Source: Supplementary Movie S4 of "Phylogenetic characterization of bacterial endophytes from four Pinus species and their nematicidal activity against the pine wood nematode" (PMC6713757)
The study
The authors isolate culturable bacteria living inside the needles, stems and roots of four pine species in Korea, make ethyl acetate crude extracts from their cultures, and test these in vitro on eggs, L3/L4 juveniles and adults of the pine wood nematode Bursaphelenchus xylophilus.

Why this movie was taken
It belongs to the egg assay. About 100 eggs in water were given the crude extract of a Stenotrophomonas sp. isolate (EB 394) at 1,000 ppm; the caption refers to the state after 24 h of treatment. Companion movies show eggs in water, in solvent (3% DMSO in methanol), in the nematicide abamectin and in a Bacillus extract. Single panel, greyscale microscope image with no fluorescent marker. The paper judged egg quality by movement of the embryo inside. The printed clock runs from 00:00 to 00:06 s over 7 frames, so this is a short clip, not the whole treatment. Scale bar 100 µm.

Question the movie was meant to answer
After treatment with this extract, do the embryos in the eggs move, and have eggs hatched?

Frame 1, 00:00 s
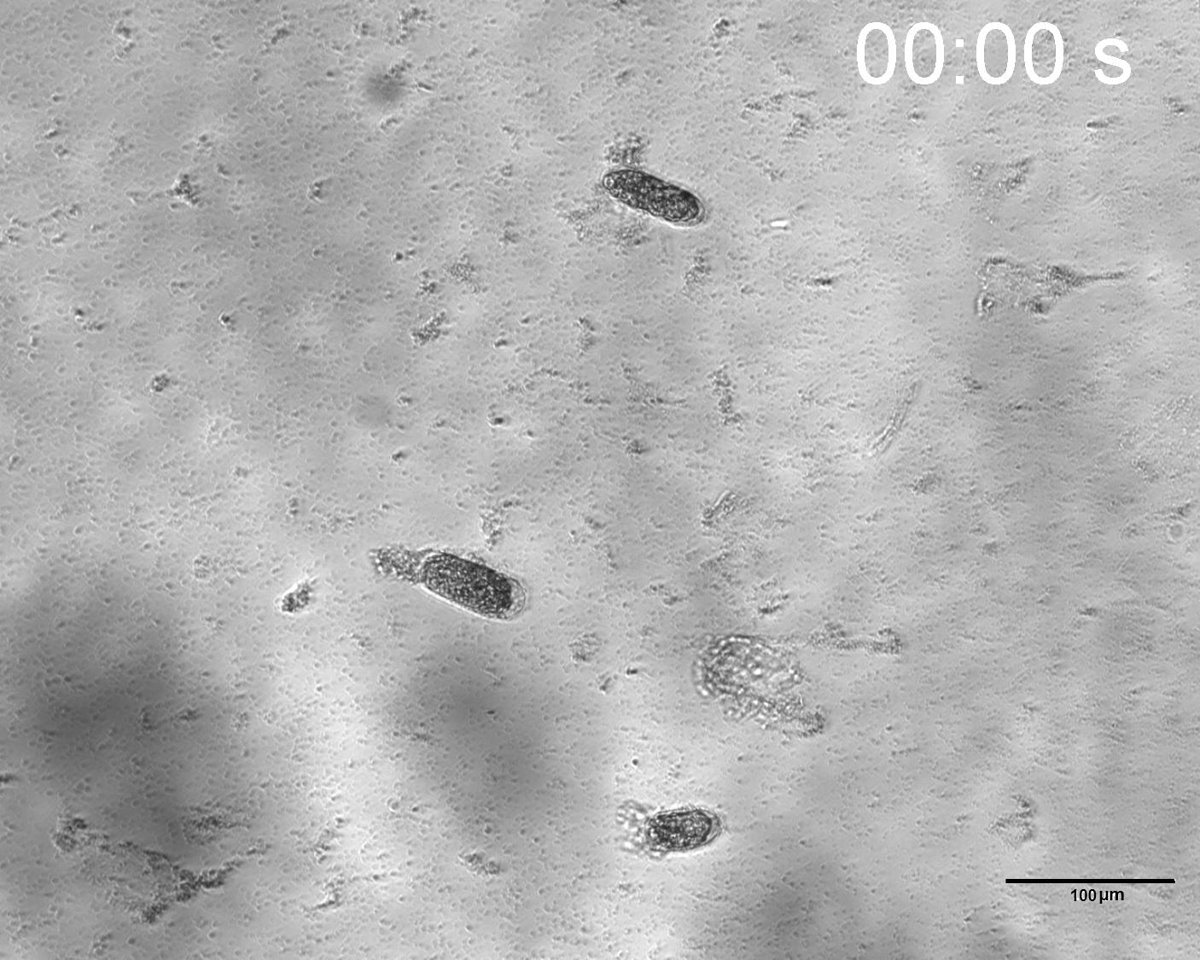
Three pine wood nematode eggs lie in the extract, each an embryo or egg mass enclosed by a thin, transparent shell. In nematodes such as C. elegans, a chitin layer protects the embryo and a lipid-rich barrier inside it keeps out most small molecules [PMC5603424]. In this species at 25 °C, embryonic development takes about 20 h [PMC9427778]. Once body-wall muscle works, the folded worm twitches and turns, and it moults once inside the egg and hatches as a second-stage juvenile [PMC5658132]. Movement therefore reports a living embryo that has reached the muscle stage, and the assay asks whether bacterial metabolites stop this development.

All three eggs are unhatched at the time the caption gives as 24 h. Dense granules, probably yolk and lipid, fill them, as they also fill healthy early embryos, and I can make out no folded worm, gut or pharynx. In the companion water clip, by contrast, the eggs are clear enough to show smooth folded worms. Two eggs are about 65 µm long; the third is about 46 µm and may be tilted. Each has a clear space between contents and shell at one pole, widest in the middle egg, which can be normal fluid-filled space. Granular material clings to the eggs, but similar material clings to eggs in water, so it need not be leaked contents or extract precipitate. No free juvenile is recognisable; the faint rod nearby is probably too short. The embryos may be early, arrested or degenerating; one frame cannot show stillness, and an early living embryo would not twitch.

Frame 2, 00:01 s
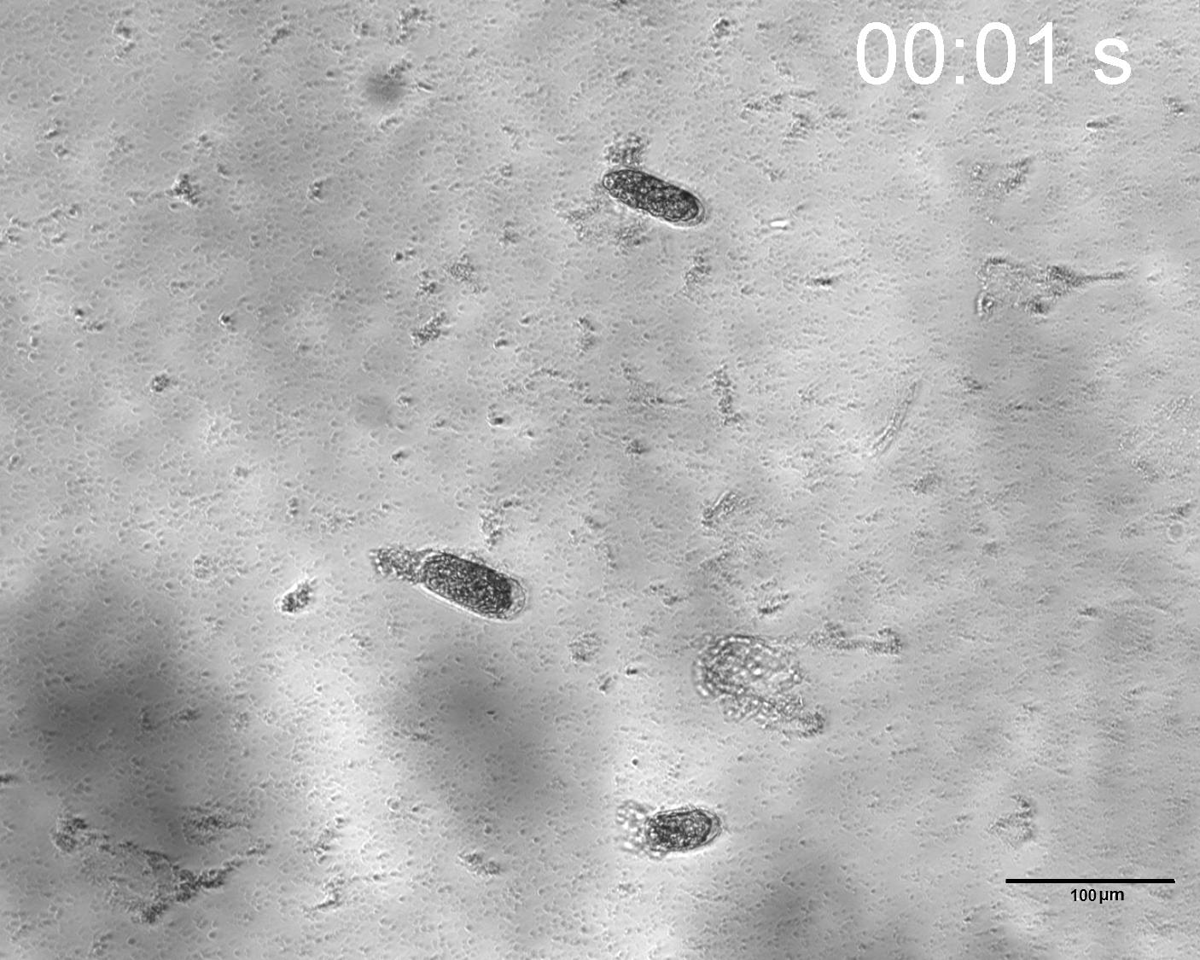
None of the three embryos twitches over this second. The outline of the contents, the gap at the pole of the middle egg and the shells all hold their places, so there is no sign of body-wall muscle pulling on the contents. Individual granules change so little that any motion inside is near the limit of detection. In the companion water clip, folded worms rearrange unmistakably within one second, and in C. elegans young moving embryos are active almost continuously [PMC9448323]. Stillness therefore fits embryos that are dead, paralysed or have not reached the muscle stage, the last in line with their granular contents.

One second cannot separate these from a living embryo that is paused, quiet around its moult or still cleaving. In another nematode that moults inside the egg, the worm lies almost motionless for about 2.5 h before hatching [PMC4177371]. The material clinging to the eggs also stays unchanged, so nothing is visibly leaking out. No egg hatches.

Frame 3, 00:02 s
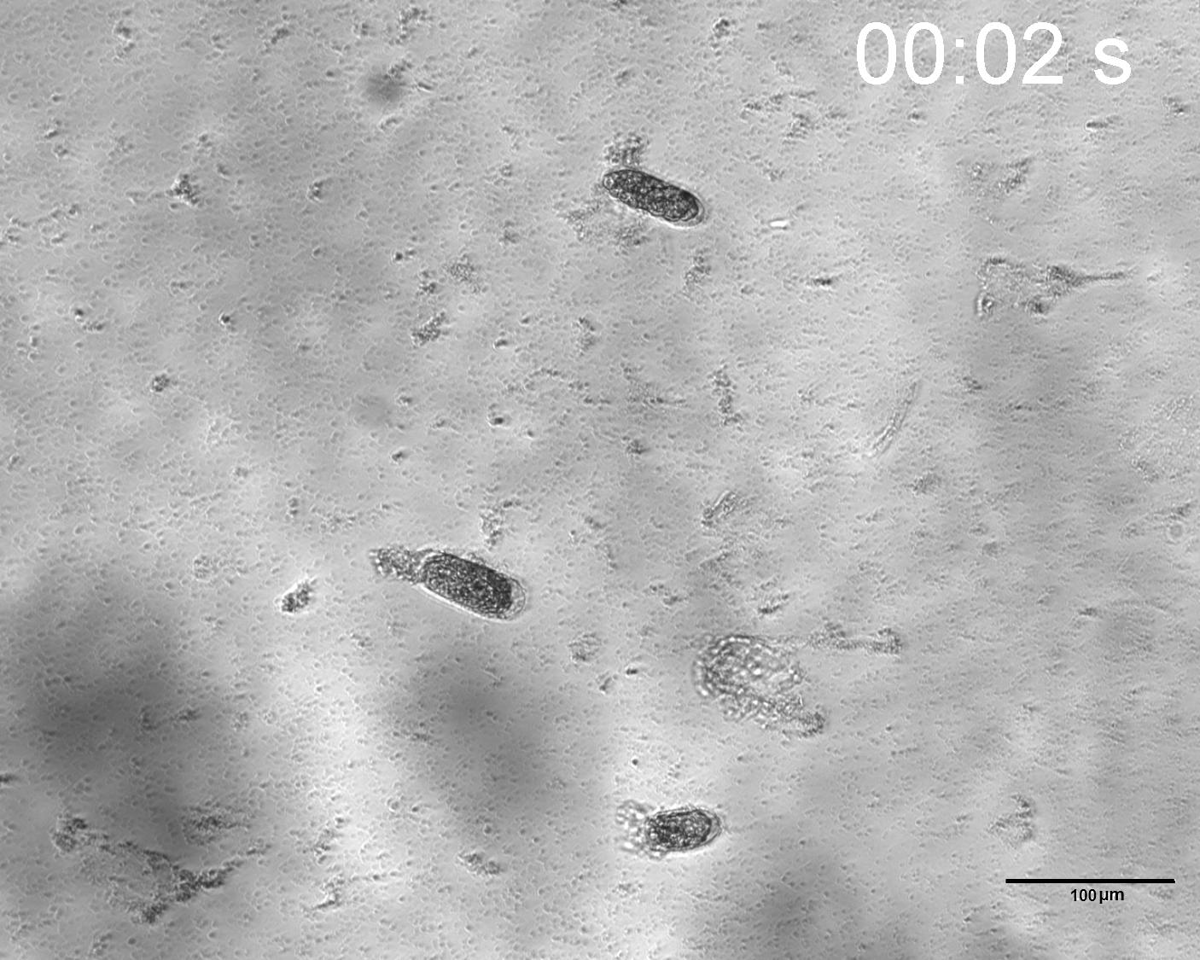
The three embryos remain without a twitch and unhatched after two seconds. Their outlines and shells hold their places, so no body-wall muscle is visibly acting on the contents. Inside each egg, however, the granule pattern has begun to change slightly, while the clinging material keeps its pattern. This small internal shift could be granules jostling in fluid cytoplasm or slow flow within cells; it is far weaker than the worm movements in the water clip.

The contents of the egg nearest the faint rod have a scalloped edge at one pole, just inside the shell. This could be the rounded outline of cells in a cleaving or arrested embryo, or cytoplasm that has clumped as it died; a tightly folded worm is less likely, but I cannot exclude it. The first two fit an embryo without working muscle, so its lack of twitching alone would not prove death.

The rod, about 50 µm long, neither bends nor moves. Newly hatched juveniles of this species are several times longer, so it gives no evidence of hatching.

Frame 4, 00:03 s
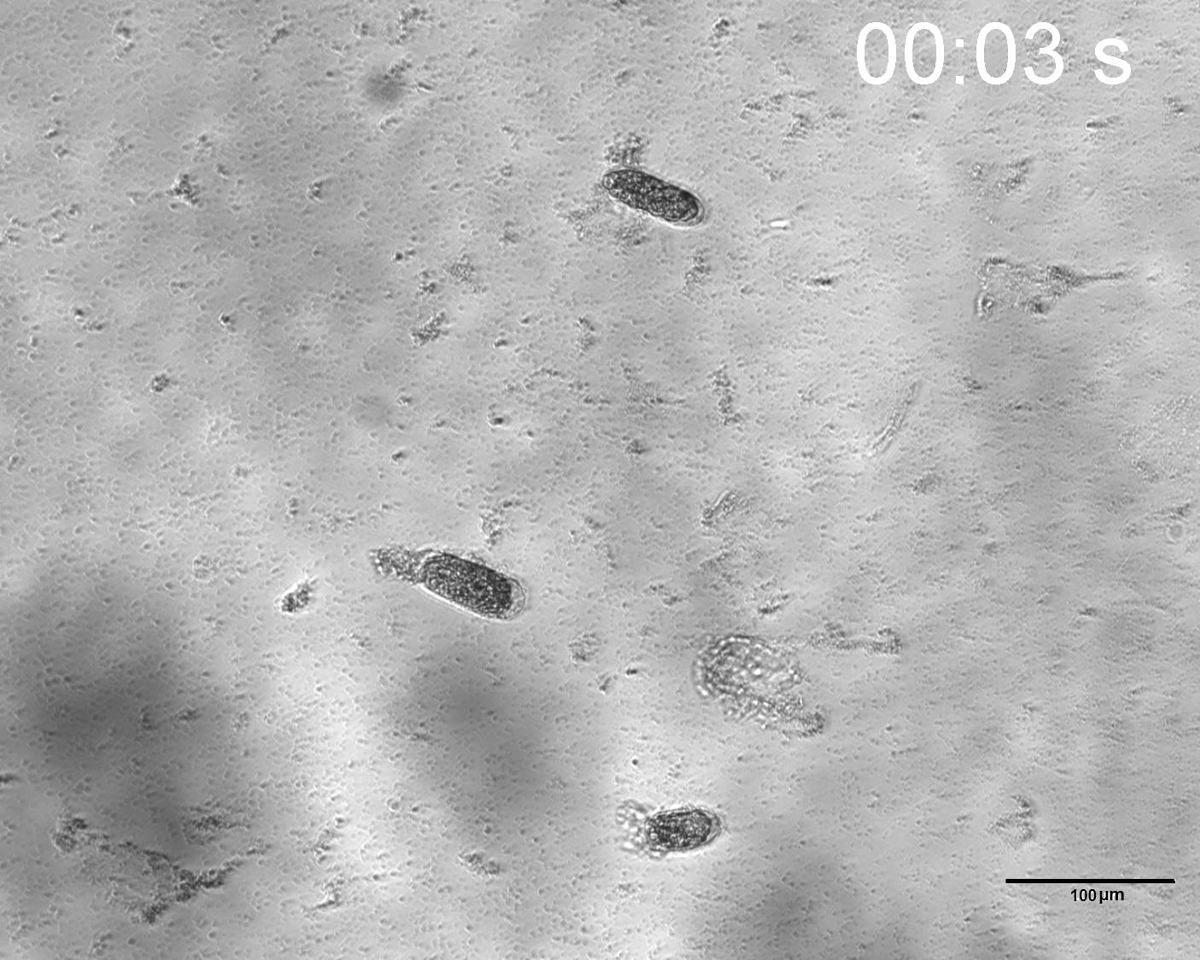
The embryos still make no twitch and stay unhatched through the third second, but the granules inside all three eggs are slowly rearranging. Their pattern has drifted further from the start, mostly by less than half a micrometre, while the clinging material and the loose granular mass keep theirs. The change lies inside the eggs, with outlines and polar gaps fixed, so it is not muscle moving a body. Probably granules jostle by Brownian motion in fluid cytoplasm, or are carried by slow flow within cells. Brownian motion continues in dead contents, so this does not prove life, but the contents have not set solid.

In the middle egg, some granules seem to run in faint curved rows parallel to the shell at the pole away from the gap. They lack the smooth body margins that folded worms show in the water clip, so a folded body is possible but not favoured.

Between the middle and shortest eggs lies a pale, loose granular mass with no clear shell. It could be a burst egg's contents, precipitate or debris, and it does not change.

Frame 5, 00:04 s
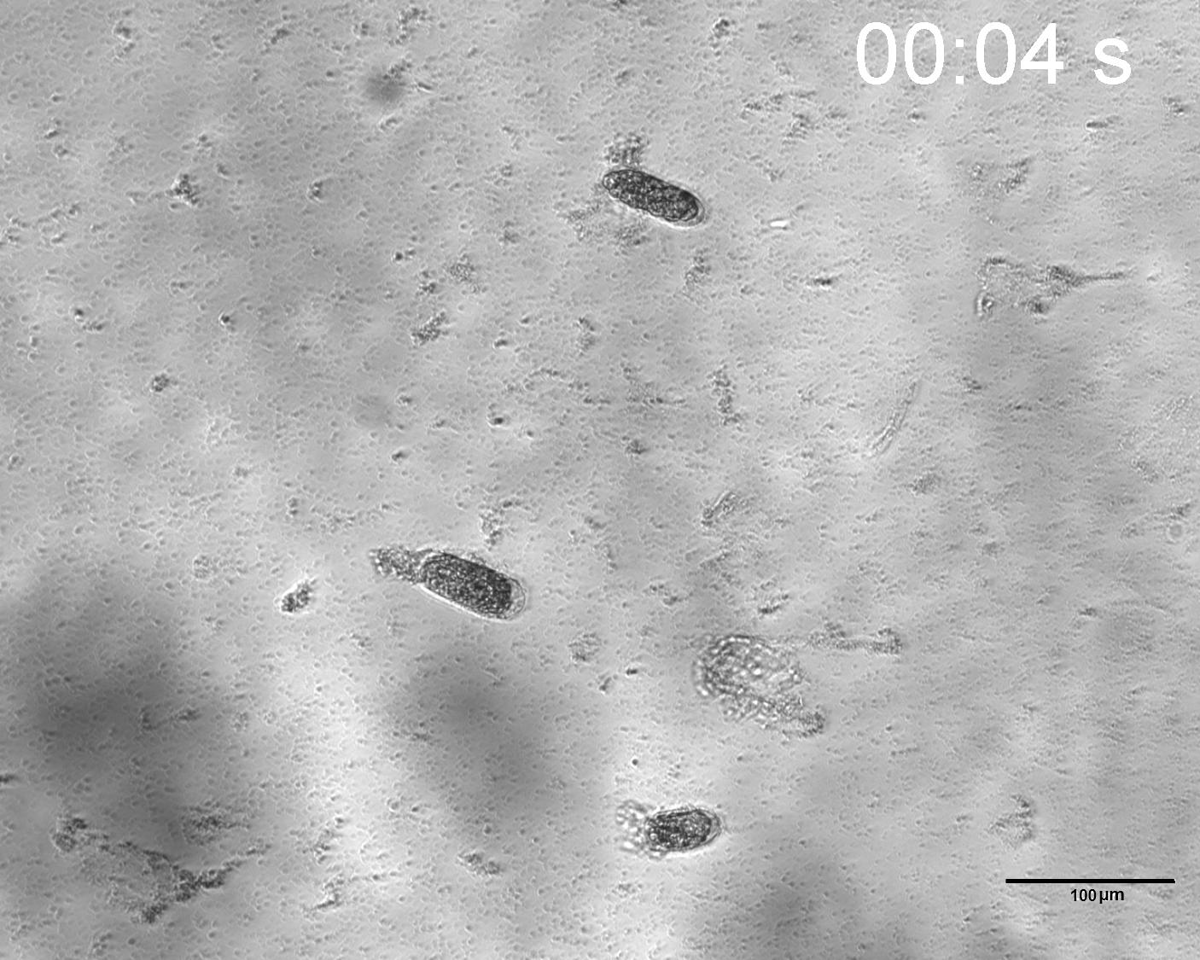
The three embryos show no muscle contraction and stay unhatched through the fourth second: shell outlines, the edges of the contents and the polar gap in the middle egg all hold their places. The granules within each egg continue their slow rearrangement. Its steady build-up, without any sudden jump, suits jostling or slow flow in cytoplasm better than twitches, which would move large parts of an embryo together. The faint curved rows in the middle egg still do not resolve into a body with a clear margin. A folded, paralysed worm remains possible there, but granular cytoplasm explains them as well.

The fine particles around the eggs show neither general drift nor obvious Brownian jitter, so many have probably settled or stuck to the surface. Their stillness therefore says little about flow in the fluid. The fixed positions of the eggs are better evidence that no twitch is being masked. The pale granular mass also keeps its form, so no rupture or leakage is visible.

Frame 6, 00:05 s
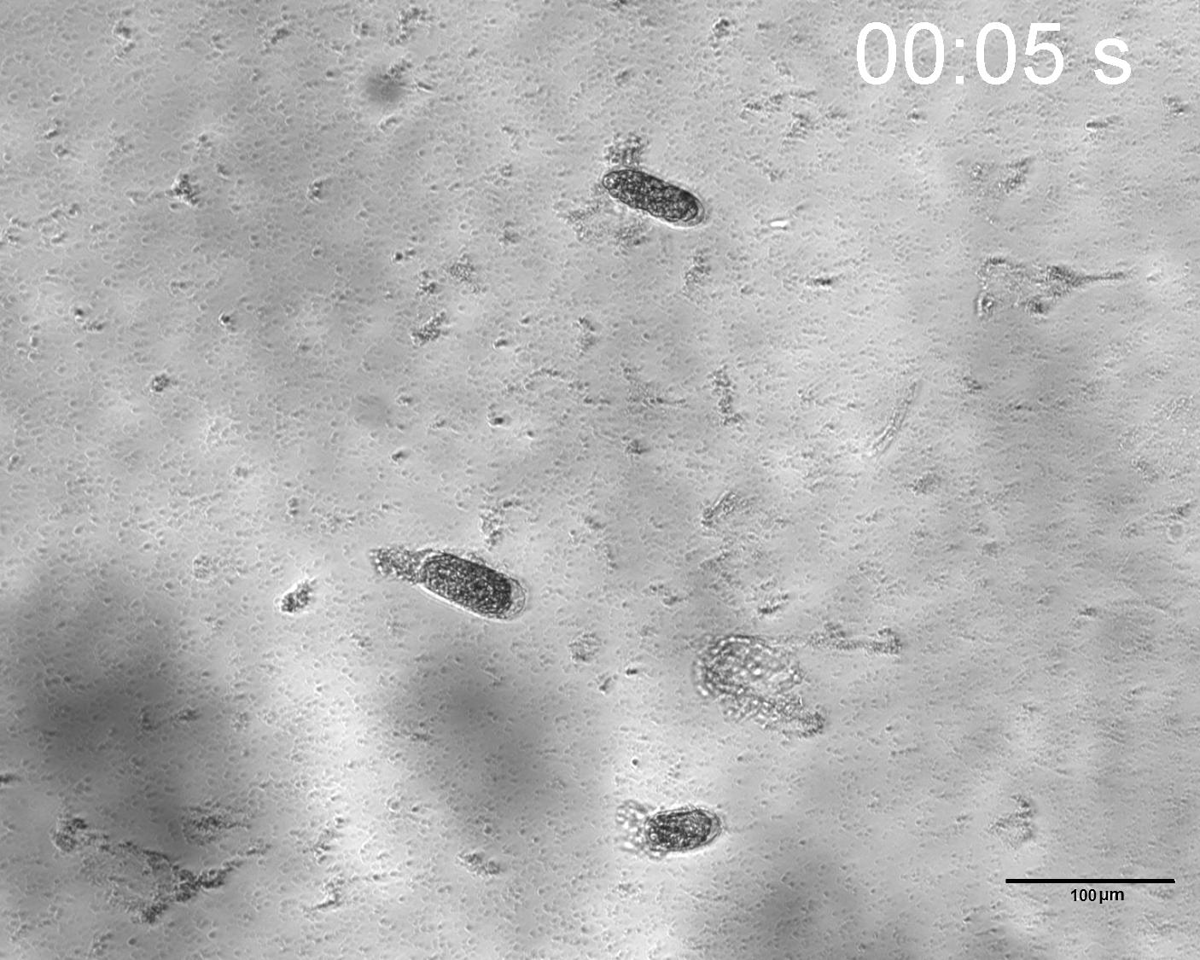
The three embryos show no muscle activity through the fifth second, and none hatches. In the egg nearest the faint rod, the rounded, scalloped outlines at one pole keep their shape and spacing just inside the shell, although granules within the egg go on shifting slightly. A worm turning or twitching there would displace the outlines, so they fit a cleavage-stage embryo or clumped cytoplasm better than an active juvenile. Granules moving within a fixed outline would suit fluid cytoplasm inside cells, though they could also jostle in a dead egg. A folded but paralysed worm remains possible.

Arrest is suggested mainly by the eggs remaining unhatched and without a recognisable worm at the caption's 24 h, and how strongly depends on their age when treatment began and on when the clip was taken. The extract may have stopped cell division, slowed it or killed the embryos, but this interval cannot tell which.

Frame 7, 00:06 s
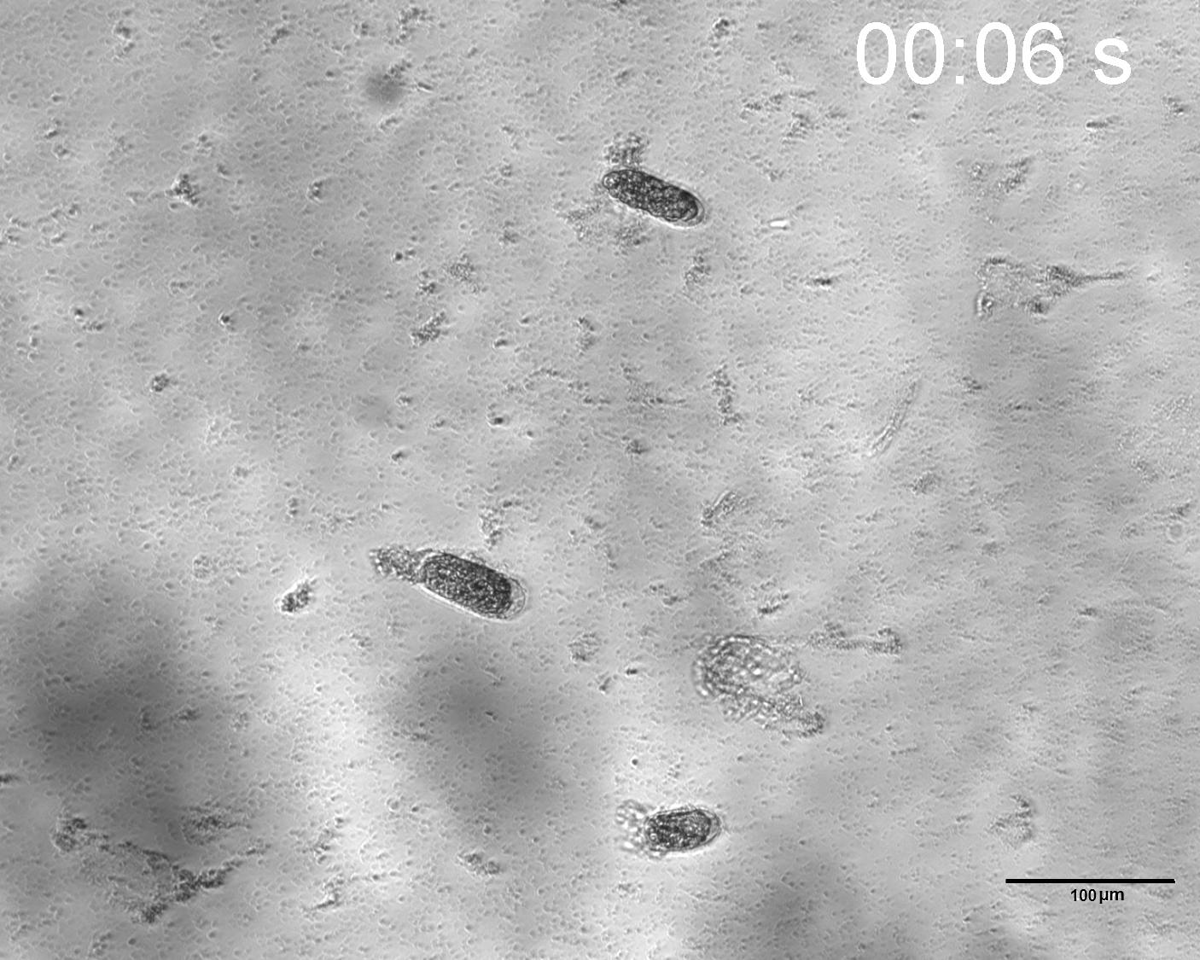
The three embryos complete the six seconds without a visible twitch, and none hatches. Their interiors are not frozen: granules in all three eggs have kept rearranging, mostly by less than half a micrometre over the clip, while the clinging material stays fixed. In the egg nearest the faint rod, the lobed outline continues along one flank as well as the pole and stays put, which favours a cluster of cells or clumped cytoplasm over a folded worm. The middle embryo keeps its polar gap, which healthy nematode eggs can also have as fluid-filled space.

No opening is visible in the shells, but clinging material hides part of them. If the extract did cause an arrest, its metabolites or solvent may have crossed the shell. The clip answers its question for these eggs only: no embryo twitches and none has hatched. The caption gives 57% hatching with this extract, against 100% in water and 95% in solvent, so these eggs would belong to the unhatched minority. The clip cannot distinguish death, reversible arrest, paralysis or slow early development. Washing eggs of known age and following later hatching would help separate these.

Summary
A pine wood nematode egg encloses its embryo in a thin chitin and lipid shell. As known from other work, development in the egg takes about 20 h at 25 °C [PMC9427778]; the embryo builds muscle, moults once and hatches as a second-stage juvenile [PMC5658132], so twitching marks a living embryo past the muscle stage. At 00:00, which the caption places after 24 h in extract, three eggs are unhatched and densely granular, with no recognisable worm. From 00:00 to 00:06, none twitches: the shells, the scalloped edge of one egg and the polar gap of the middle egg keep their places. Inside all three eggs, however, granules slowly rearrange, mostly by less than half a micrometre over the clip, while material clinging outside does not. This is probably Brownian jostling or slow flow in fluid cytoplasm, and it does not prove life. The embryos could be dead, arrested before muscle forms, paralysed, or alive but early or quiet. Yolk and lipid also fill healthy early embryos, so granularity alone does not show damage. No shell visibly opens and no material visibly leaks, but clinging material at one pole of the middle and shortest eggs would hide a small break.

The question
No embryo twitches, and none of the three eggs has hatched. This is clear for these eggs from 00:00 to 00:06, and the companion clips show that the test works: all four eggs in water and both in solvent hold folded worms that visibly move within the same six seconds. For the treatment the answer is partial, since three of about 100 eggs are seen at one time point. The caption gives 57% hatching with this extract, against 100% in water and 95% in solvent. Yet the water clip shows only unhatched, moving embryos, so when each clip was taken relative to the 24 h count is uncertain. The abamectin and Bacillus clips each contain both moving and still eggs, so single clips sample mixed populations. Stillness is consistent with the extract stopping development, but the clip cannot show that the extract caused it, or separate death from reversible arrest, paralysis or an embryo too young to move.

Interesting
First, the granules move within fixed outlines. The slow change grows steadily over the six seconds in all three eggs, and still, granular eggs in the abamectin and Bacillus clips show something similar. The motion is well supported, its cause is not. Tracking granules at higher magnification in live, killed and metabolically blocked eggs would separate random jostling from active flow.

Second, the egg nearest the faint rod has lobed contents along a pole and one flank. They could be blastomeres of an embryo stopped or still progressing through cleavage, or clumped dying cytoplasm. Confidence is low to moderate; nuclear staining and imaging of age-matched eggs through treatment would distinguish these.

Third, granular material sits at one pole of the middle and shortest eggs, and a loose granular mass lies between them. Similar material clings to eggs in water, so ordinary debris is the simpler reading of what clings to the eggs, and rupture or extract precipitate is not needed to explain it. The shortest egg need not have lost contents: an even shorter egg in the Bacillus clip holds an active embryo. Confidence that any egg ruptured is low; chitin staining of shells, a dye that normally cannot enter, and time-lapse from the start would test it.

